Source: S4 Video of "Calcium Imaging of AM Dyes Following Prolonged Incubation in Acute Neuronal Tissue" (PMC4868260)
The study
The authors load acute rodent brain slices (300 µm, parasagittal) and wholemount retinae with calcium-sensitive AM dyes, keep them in a controlled recovery chamber at 16°C, and compare calcium signals in tissue imaged less than 4 h and more than 24 h after dissection.

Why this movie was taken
It shows an acute brain slice more than 24 h after slicing, with glutamate applied locally; the methods for this test give 100 µM for 1 s, and applications may be repeated. The dye is Fura-2 or Fluo-4 (not stated for this movie), loaded into neurons and glia. The pseudocolour most likely shows fluorescence change relative to baseline (dF/F), with blue low and warmer colours towards red high calcium. There is a single panel with black side borders. Imaging was at 0.3-3 Hz in sequences of about 5-7 min; the exact rate, the application times, the species (rat or mouse) and the scale are not given for this movie, and no clock or scale bar is visible in the frames checked.

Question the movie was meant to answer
Does calcium in the cells of a slice kept for more than 24 h change when glutamate is applied locally, and if so where, when and how does it evolve over time?

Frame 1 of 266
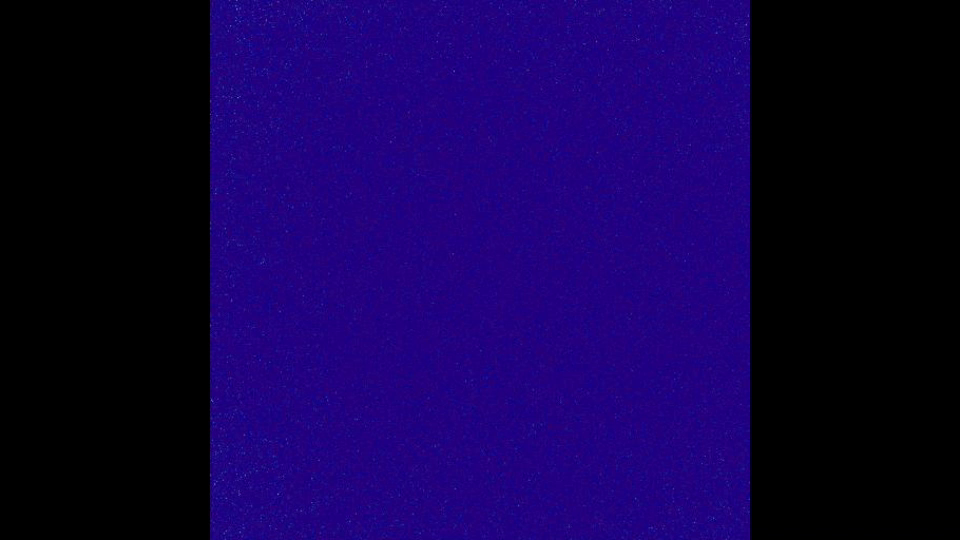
The tissue is an acute brain slice, a network of neurons and glia kept alive for more than a day after cutting and loaded with an AM calcium dye that esterases inside the cells trap in the cytosol. In such cells, pumps and exchangers normally hold free cytosolic calcium near 100 nM, against millimolar levels outside and large stores in the endoplasmic reticulum. Glutamate breaks that balance: AMPA and NMDA receptors depolarise neurons and admit calcium, partly through voltage-gated channels, while group I metabotropic receptors release stored calcium in neurons and astrocytes. Transporters, mostly astrocytic, then clear the glutamate. A local application therefore tests whether receptors, membrane potential, stores and calcium extrusion still work after so long ex vivo.

At this moment the slice sits at its calcium baseline: the signal is uniformly low, and no soma, process or wave stands out in the whole field or the close-up. The scattered speckle is probably detector noise, amplified where dye fluorescence is weak. Because the display most likely shows change relative to baseline, resting cells are invisible by design, so this quiet field says nothing yet about how many cells are loaded or alive, or about their absolute resting calcium.

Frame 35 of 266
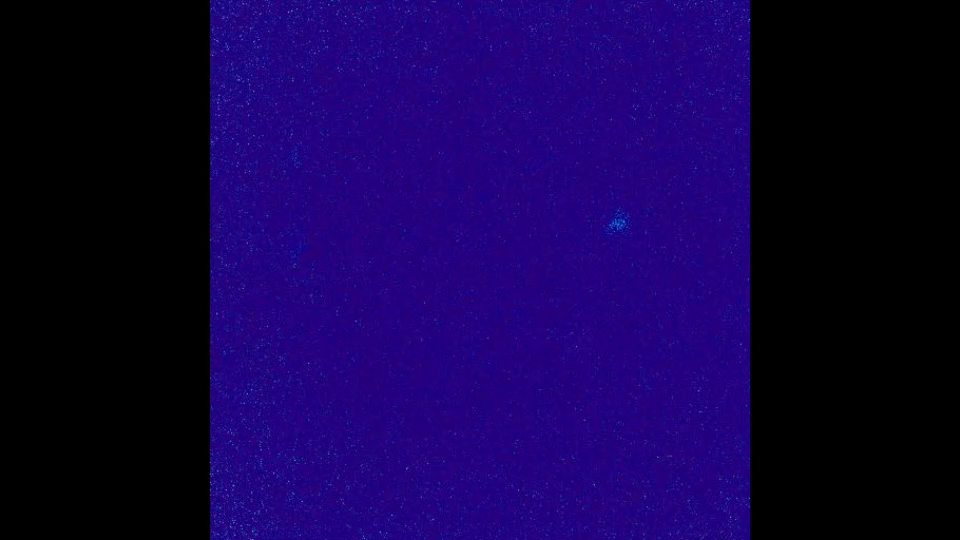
A single small site in the slice has raised its calcium while the tissue around it stays at baseline. It is silent through frame 18, present by frame 24, somewhat stronger by frame 29 and still raised at frame 35, with no clear spread. Its compact, slightly angular outline would suit one cell body, or a tight cluster, but without a scale I cannot tell which.

If the 266 frames span the stated 5-7 min, this rise has lasted more than ten seconds. That favours sustained entry or IP3-driven store release, as in spontaneous astrocyte signals, over a single action potential, whose somatic calcium usually decays within a second or so. A neuron firing repeatedly or losing calcium control could look the same.

A glutamate puff would probably recruit many neighbours, so this may be spontaneous activity or slight pipette leak. The application time is unknown, so a weak early response remains possible.

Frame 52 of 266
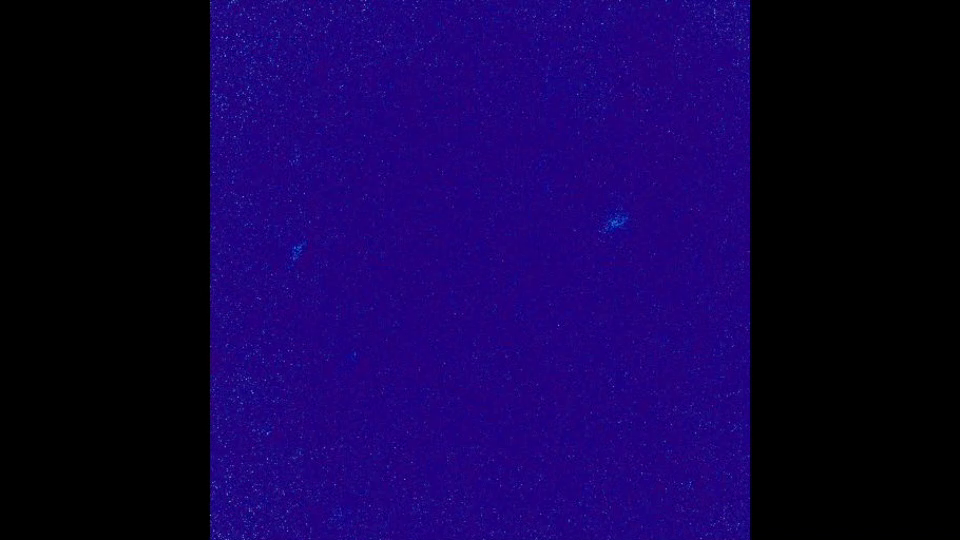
A second, widely separated site in the slice now appears to be raising its calcium, while the first stays raised as a plateau. The new site was already faintly present at frame 35, so my "single site" was slightly too strict. It strengthens gradually to frame 52 as a narrow, oblique patch, and the tissue between the two stays at baseline, so no wave links them.

If the recording lasts 5-7 min, the first site has been raised for roughly half a minute or more. That further weakens a brief spike and suits slow store release with continued entry, as in astrocytes, or a stressed cell whose pumps cannot keep up with its calcium leak. The staggered, creeping onsets do not look like a 1 s glutamate puff, which should recruit neighbours together. However, the new patch has a slightly reduced signal along one flank, so a small movement or swelling of a loaded cell could mimic its rise.

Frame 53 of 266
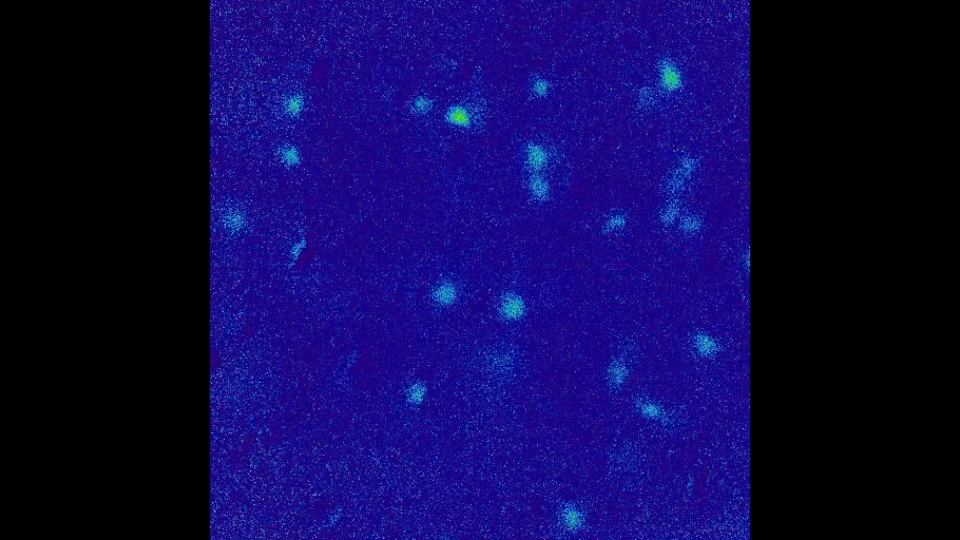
About twenty scattered cells raise their calcium together, within one frame (roughly 1-2 s if the recording lasts 5-7 min). This is very probably the glutamate arriving, and it shows that many cells can still respond after more than a day ex vivo. Most responders are compact and rounded like somata, and lack the paired loss of signal that movement would produce.

Such an abrupt onset favours AMPA and NMDA receptors depolarising neurons and opening voltage-gated calcium channels. Metabotropic store release usually lags by a second or more, so at this frame rate it could still contribute. With no wavefront visible, ejected glutamate may have swept the field quickly, or synapses may have helped recruit cells. Two cells in the upper half respond most strongly, perhaps through receptor density, dose or dye loading; the faint field-wide haze probably reflects neuropil or deeper cells.

Both earlier sites also step up in this frame. The first is therefore probably a living, glutamate-sensitive cell whose slow rise began before the puff. The oblique patch brightens without its dark flank deepening, so its jump is probably a calcium signal in or around that structure, added to an offset from slow movement.

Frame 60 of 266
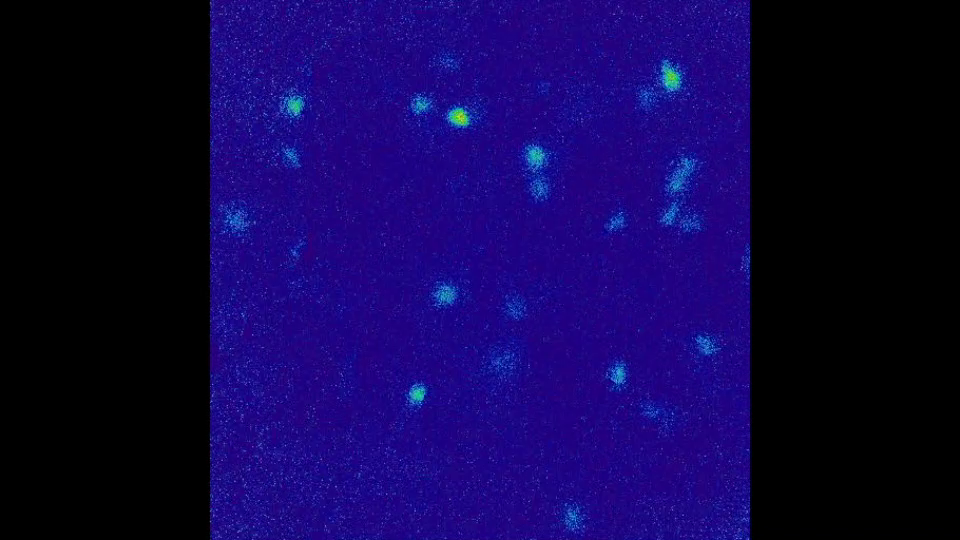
The responding cells complete their calcium rise and begin to recover, each at its own pace. Calcium keeps climbing until about frames 55-58, roughly 3-8 s after onset if the recording lasts 5-7 min. That outlasts a nominal 1 s puff, so lingering glutamate, continued firing or store release probably prolongs the drive.

Recovery then separates cells that rose together: a small upper cell and an elongated lower-right one fall to near baseline by frame 60, and a round central cell most of the way, while the two strongest responders and a few others stay well raised. The fast cells probably lost their depolarising drive and cleared calcium through plasma-membrane pumps, Na⁺/Ca²⁺ exchange and SERCA. Slow cells may have larger loads, stronger buffering (including by dye), weaker extrusion or metabotropic store release; decay alone cannot identify them as glia. A faint upper patch rises and falls with the rest, so it gives no sign of a separate, slower store release. The field-wide haze is almost gone by frame 60, consistent with thin neuropil processes clearing calcium quickly.

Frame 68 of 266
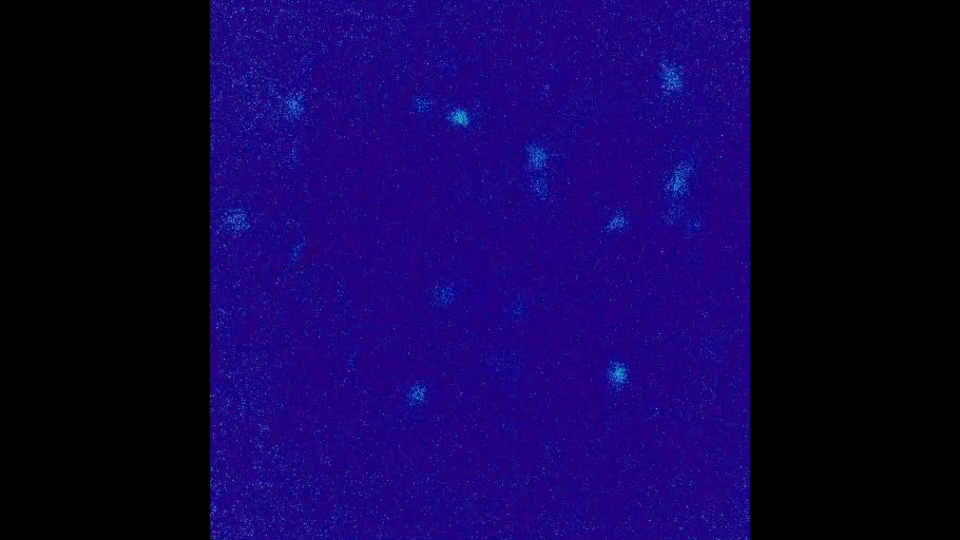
Most responding cells are now returning calcium toward baseline, so glutamate removal and calcium extrusion still work in this tissue. The fall is steepest up to about frame 64, then slows; the whole interval is roughly 9-13 s if the recording lasts 5-7 min. Na⁺/Ca²⁺ exchange, plasma-membrane pumps and SERCA probably carry the early fall, with the tail reflecting calcium released from buffers and mitochondria, or residual entry.

Peak size does not set the pace. The two strongest responders fall side by side, both passing half of their peak signal about nine frames after onset, while a moderate responder in the lower half hardly declines and now rivals them. That cell may have sustained entry, store release or weak extrusion; its identity remains open.

The site that was already raised before the puff declines too, but slowly. No new cells join and no wave spreads, arguing against spreading depolarisation or widespread excitotoxic calcium overload so far.

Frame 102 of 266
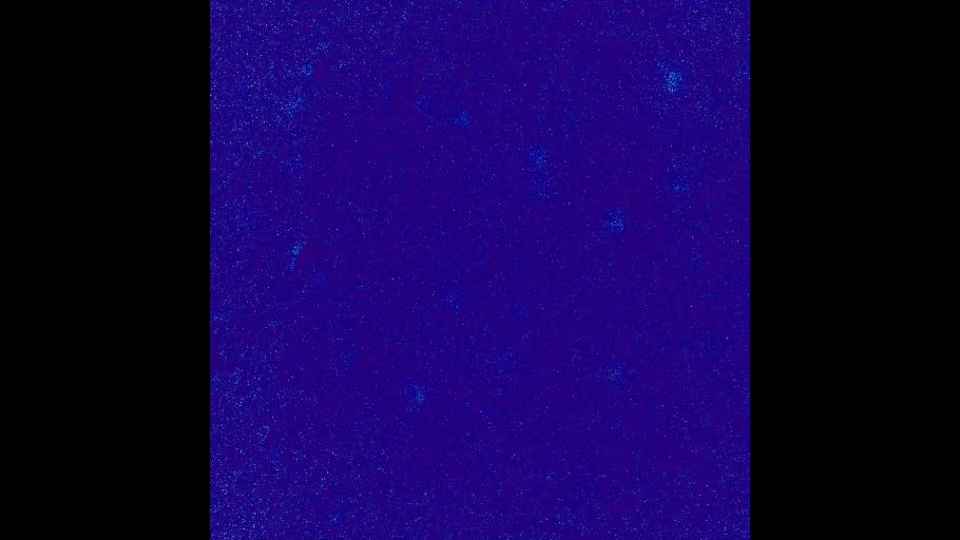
The responding cells bring calcium most of the way back to baseline over roughly 40-55 s if the recording lasts 5-7 min. This slow tail probably reflects extrusion keeping pace with calcium leaving buffers and mitochondria, though bleaching could exaggerate the fall. The lower cell that seemed to hold its calcium also declines steadily and is almost gone by frame 102, so it was a slow recoverer rather than a cell with failed extrusion. Recovery still differs between cells: one near the upper edge stays modestly raised, and a few others remain faintly so.

One cell of the central stacked pair interrupts its decline. Its calcium rises again around frame 91 and falls by frame 96, while its partner does not follow. A brief bout of firing or store release within that cell would fit; a second glutamate application should recruit neighbours.

The narrow oblique patch persists through the others' recovery, again favouring movement there. No delayed overload appears.

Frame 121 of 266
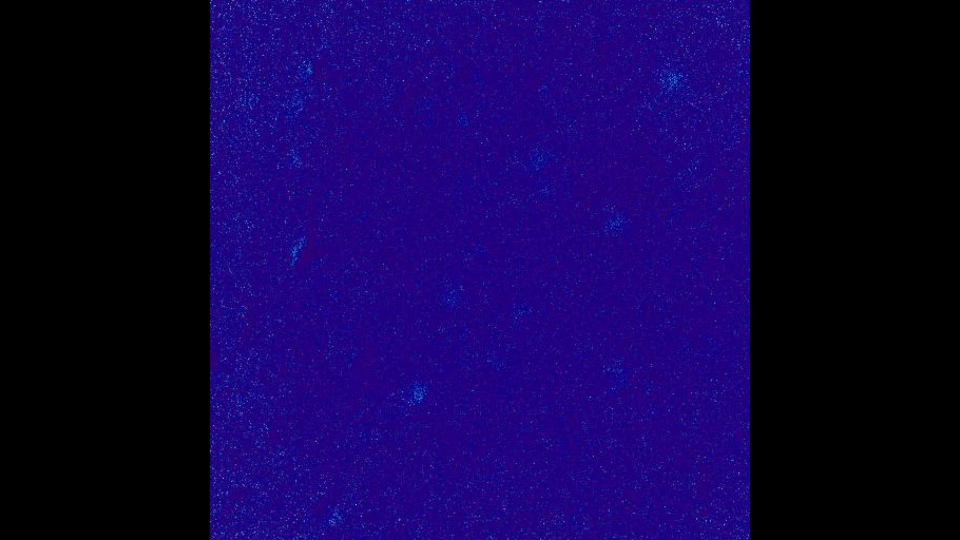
Most responding cells now hold calcium slightly above or near baseline, with only a slow residual decline, so the glutamate response is largely over. The cell near the upper edge stays modestly raised, as would fit slow extrusion, weak continued entry or a shifted resting level; the display cannot separate these.

One cell in the lower half reverses course. Its calcium falls until about frame 108, then climbs gradually to frame 121, roughly 15-20 s if the recording lasts 5-7 min. Neighbours do not join, so a second glutamate application is unlikely, and no paired loss of signal suggests movement. The slow rise probably reflects IP3-driven store release with store-operated entry, or a neuron gradually increasing its firing; this pace alone cannot identify the cell type.

A weak, fluctuating patch near the lower edge may be another independent rise, but it barely exceeds the noise. The oblique patch keeps its reduced flank, still favouring movement.

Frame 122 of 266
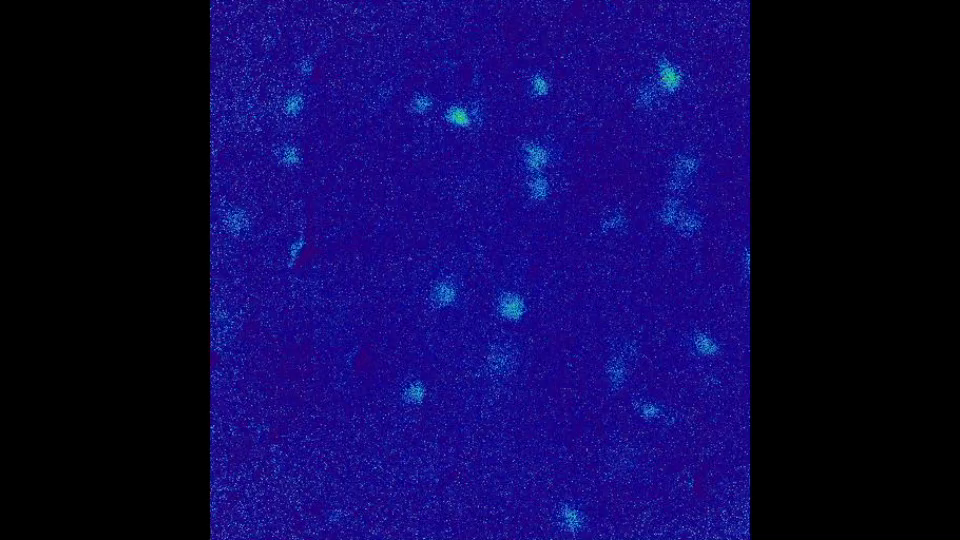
About twenty scattered cells raise their calcium together again, within one frame, so a second glutamate application has very probably arrived. It comes 69 frames after the first onset, about 80-110 s if the recording lasts 5-7 min. The pattern resembles the first response: two upper cells again lead, and both members of the central stacked pair join.

Such repeatability suggests that the earlier recovery restored ion gradients and left enough working receptors to drive calcium entry again. AMPA and NMDA receptors with voltage-gated channels again best suit the abrupt onset, though metabotropic release could add to it. The rise may still be under way, so the two peaks cannot yet be compared.

The lower cell that was already climbing gains about as much as many of its neighbours, so its own slow rise had not emptied the stores or closed the channels that glutamate uses. The mildly raised site in the right half, which rose before the first puff, gains only a little in this frame. The oblique patch brightens again while its dark flank stays as it was, which suits a calcium signal in or beside a structure that has slowly shifted.

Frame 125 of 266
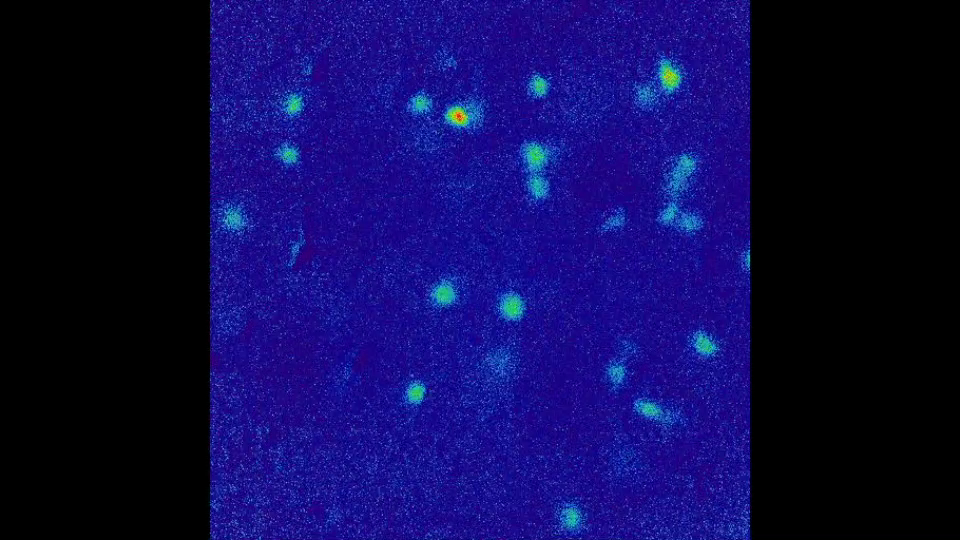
The responding cells keep loading calcium, so their drive outlasts a nominal 1 s puff again: the rise continues through frame 125, roughly 3-5 s after onset if the recording lasts 5-7 min. Most cells gain fastest up to frame 123-124 and then slow, as expected when AMPA receptors desensitise, glutamate is cleared and pumps begin to match entry. Dye saturation could also flatten the curve. The strongest upper cell still climbs at frame 125, so its peak cannot yet be compared with the first. The lower cell that had been climbing before the puff already exceeds its first peak, so the earlier rise did not weaken its response.

Weaker signals beside the two strongest cells also rise, perhaps from deeper or less sensitive neighbours, or out-of-focus light. A faint patch near the upper edge rises from frame 122 with the others and simply takes longer to stand out, so it needs no separate, delayed mechanism.

The oblique patch peaks at once and fades slightly while the others rise. That brevity fits neither a slow load nor movement alone. No wave spreads beyond the responders.

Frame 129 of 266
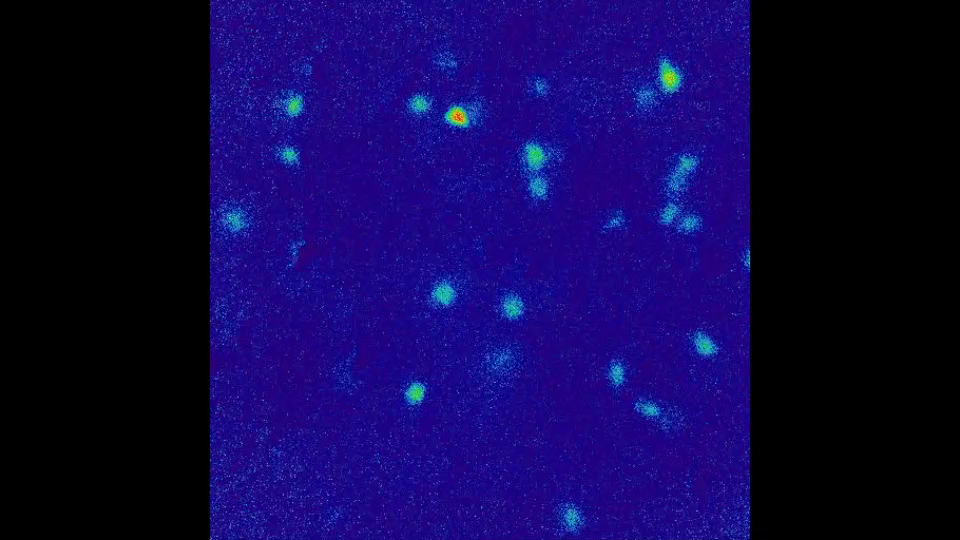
The responding cells turn from loading calcium to clearing it, but they start somewhat later than after the first application. Most level off around frames 125-127, about 3-5 frames after onset, much as before. The small upper cell then loses over half of its signal between frames 127 and 129, yet seven frames after onset it is still clearly raised, whereas at this stage of the first response it was almost at baseline. The round central cell has likewise only begun its fall, while the two strongest upper cells and the round lower-left cell stay well raised.

The same cells lead the recovery, which suggests lasting differences in extrusion, buffering (including by dye) or firing. The shared delay of a frame or two points instead to something common to all of them: a larger or longer puff, slower glutamate clearance, or sodium left from the first load slowing Na⁺/Ca²⁺ exchange. The abrupt fall after a plateau would suit a neuron that stops firing, closing its voltage-gated channels, though electrical activity is not measured here.

The field-wide haze fades early, consistent with fast clearance in thin processes, and no wave or new recruitment follows.

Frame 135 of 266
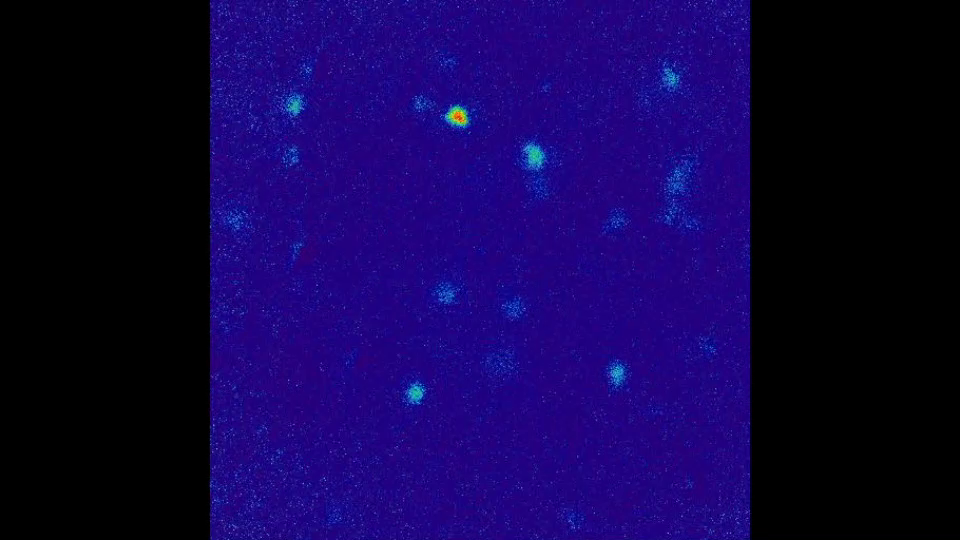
Most responding cells are clearing the second calcium load quickly, while a few keep theirs, so recovery is splitting by cell again. Thirteen frames after onset (about 15-20 s if the recording lasts 5-7 min), many responders in the right half and both round central cells have cleared most of their load. Of the two strongest upper cells, the one nearer the edge falls steeply, passing half of its peak signal about twelve frames after onset rather than nine.

The other stays near its peak, although at a similar stage after the first application it had fallen to rival a moderate responder. Continued firing, NMDA-receptor entry, store release or slower extrusion after repeated loading could sustain it, but dye saturation may hide a partial decline. The weak signal beside it fades independently, so that signal is probably a neighbour or process rather than out-of-focus light.

In the central stacked pair, the upper cell holds calcium while its partner clears it, although after the first load both had fallen by now. Such close neighbours probably met similar glutamate, so intrinsic or synaptic differences are likelier than dose.

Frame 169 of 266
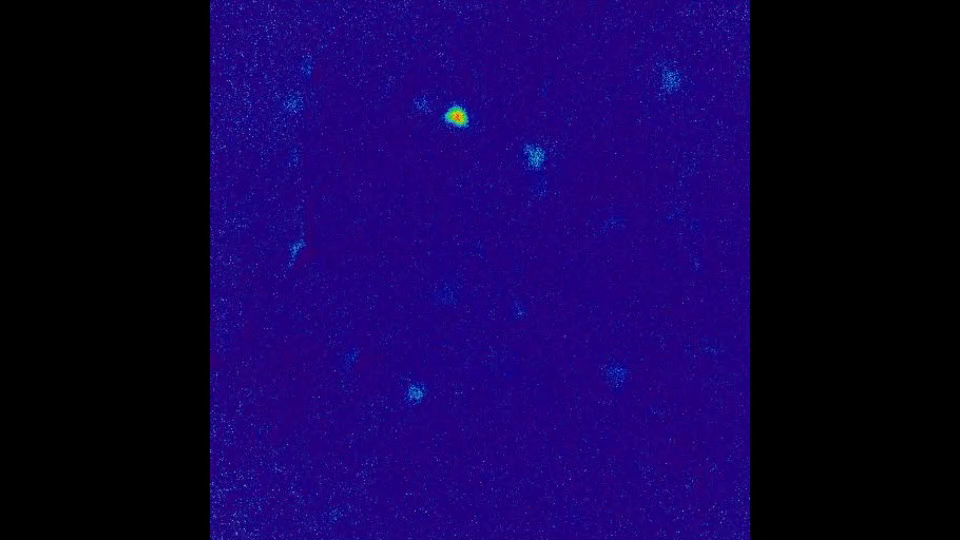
Nearly all responding cells are now completing their second recovery, while one upper cell clears its load only very slowly. Most of the right-hand cluster had already faded by about frame 137; its slowest member follows between frames 141 and 146. The round central cells approach baseline, and the lower-half responders decline steadily. The upper cell of the central stacked pair holds its calcium until about frame 141, then falls slowly, so it was a late recoverer.

The exception has lost only a small part of its signal by frame 169, 47 frames after onset (about 55-75 s if the recording lasts 5-7 min), though it had largely recovered by a similar stage after the first application. Lingering glutamate is an unlikely cause, since its neighbours recover. Persistent firing, sustained NMDA-receptor entry or impaired extrusion or mitochondrial uptake could hold it up; in cultured neurons, sustained toxic glutamate can lead to delayed calcium deregulation (PMC9313431), but that is not shown here. Dye saturation may hide partial decline.

The overload does not spread. The oblique patch and its reduced flank persist and the patch slowly strengthens, again favouring slight tissue movement for its lasting part.

